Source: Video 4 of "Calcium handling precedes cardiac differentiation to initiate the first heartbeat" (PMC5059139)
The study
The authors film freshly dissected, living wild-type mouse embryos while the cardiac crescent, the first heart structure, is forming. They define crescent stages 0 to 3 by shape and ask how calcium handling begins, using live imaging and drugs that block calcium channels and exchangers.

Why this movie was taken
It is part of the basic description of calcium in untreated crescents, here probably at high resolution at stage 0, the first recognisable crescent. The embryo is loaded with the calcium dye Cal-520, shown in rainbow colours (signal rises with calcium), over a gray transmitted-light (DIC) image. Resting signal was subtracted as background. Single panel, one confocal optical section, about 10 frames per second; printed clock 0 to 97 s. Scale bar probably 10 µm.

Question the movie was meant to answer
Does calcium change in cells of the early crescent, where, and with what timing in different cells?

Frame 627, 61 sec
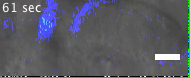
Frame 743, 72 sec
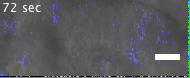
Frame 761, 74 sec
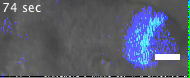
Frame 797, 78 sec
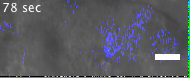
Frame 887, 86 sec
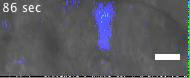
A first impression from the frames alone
Three neighbours fire in one outward sequence, and the right-hand cell fires early. In two earlier rounds the right-hand cell followed the elongated cell by 4.7 s, with a quiet strip between them. In the third round a slim band in that strip fires about a second after the elongated cell, and the right-hand cell follows within about 2 s of the elongated cell and about 23.5 s after its own last firing, against 27 s. This is the closest event here to a switch from isolated firing to local recruitment, as might be expected when a bridging cell becomes excitable. It is a single event, so coincidence remains possible.

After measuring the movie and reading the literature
Gap cell fires once, neighbour fires early
In one mouse embryo just before the heart starts to beat, two slowly flashing cells that twice flashed about 4 seconds apart flashed about 1 second apart in the single round in which the thin cell between them also lit up strongly; whether one cell triggered the next is untested.

The tests that would establish a cause were not possible here: many cycles of the same cells, coupling block, voltage or volume imaging. The one spatial test available did not support triggering from the band side. What follows is one event, in 1 of 3 rounds, in one embryo.

Before the heart beats, cells of the cardiac crescent raise their calcium slowly and, according to the source paper, without synchrony. In this recording the elongated cell reaches half-rise at 20.4, 47.2 and 73.5 s and the right-hand cell at 24.6, 51.3 and 74.8 s. The lag is 4.2, 4.2 and then 1.3 s, and it shortens at every threshold tried. The elongated cell keeps time (26.7 and 26.3 s); the right-hand cell shifts, from 26.7 to 23.5 s. In that third round a narrow band filling the gap between them rises at 73.8 s and fades within 1.4 s. It is nearly dark while each neighbour fires in round 2, so it is not their blur. Frame, drift and clock checks show no artefact. All this is seen.

Several measurements count against a simple chain. The right-hand cell rises as a whole, with no measurable lead on the side facing the band, and it has a slow foot in all three rounds. Weak activity over the upper band at 65.5 s moved neither neighbour. The elongated cell was itself lower, wider and longer in round 3, so a broader event or a cell outside the section could be involved. In the wide-field stage 0 movie, ordered firing between neighbours is not significant (14 vs 11.3 expected, p=0.24); that test would usually catch recruitment by a fifth of events but not by a tenth.

Local recruitment (about 40%) is barely ahead of coincidence (about 38%). The order, the place and the selective advance favour it; a post hoc shift test gives 1.1%, and a simpler estimate about 4%. Cause and route are untested.

Figure 2D' already plots the two main cells, and their third peaks nearly coincide. The band has no trace and the change is not discussed; Figure 4 and the supplements opened add no neighbour timing. The Discussion speculates that a pacemaker cell may entrain neighbours. Cultured heart cells are known to adopt a neighbour's rhythm. What is left as new is small: one strong firing of a gap cell, with only the outer cell fired early.

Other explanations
1. Coincidence of independent oscillators, about 38%. For: 1 of 3 rounds; paper describes variable, unsynchronised cells; R ramps up slowly in all 3 rounds and rises without direction; neighbour test negative. Against: E's two intervals agree within 0.5 s, while R jumps by 3.3 s exactly when the band fires.
2. Shared drive or an out-of-plane cell, about 16%. For: single optical section; E slower, wider and spread left in round 3. Against: E's onset is on schedule and onsets are staggered.
3. Band is only an edge or process of E or R, about 4%. Against: it is 0.015 and 0.004 while E and R fire in round 2, and it fades while both persist. Volume imaging is still needed to call it a cell.
4. Drift, splice or display artefact, about 2%. Against; the paper's own F/F0 traces show the same E and R timing.

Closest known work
Nearest: PMC5059139 (the source, opened). Same two cells, same traces plotted; entrainment offered as speculation. Left as new: the band's single strong firing in the gap, and that only the right-hand cell shifted (about 3.3 s early).
PMC517946 (opened): asynchronous rat cardiac myocytes synchronise after contact, one adopting the other's rhythm. Differs: culture, beating cells, minutes, no third cell.
PMC10891142 (opened): simulation of a third cell (fibroblast) linking two unconnected myocytes, with delays or premature stimuli. Differs: model, diseased adult tissue.
PMC9780451 (opened): model in which loosely linked dormant cells make a rhythm together; sinus node, not embryo.
PMC4285868 (abstract only): imaging methods for early mouse contraction.
A zebrafish first-heartbeat study recalled from memory was not found and is untested.

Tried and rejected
- Cut or uneven clock: rejected (E's interval preserved).
- Band as spill-over from E or R: rejected.
- 'Quiet strip' in all other rounds: only roughly true.
- R's rise starting on its band side: tested, not found. Time step is about 0.2 s, so a faster spread would be missed.
- General neighbour recruitment at stage 0: not significant with 79 sites and 69 events; has power for 20% or more of events, little for 10%. The media3 wave was not a usable positive control.
- Ten searches found no report of bridging-cell recruitment in the mouse crescent (checks without others, 30, 31, 36); this does not prove absence.

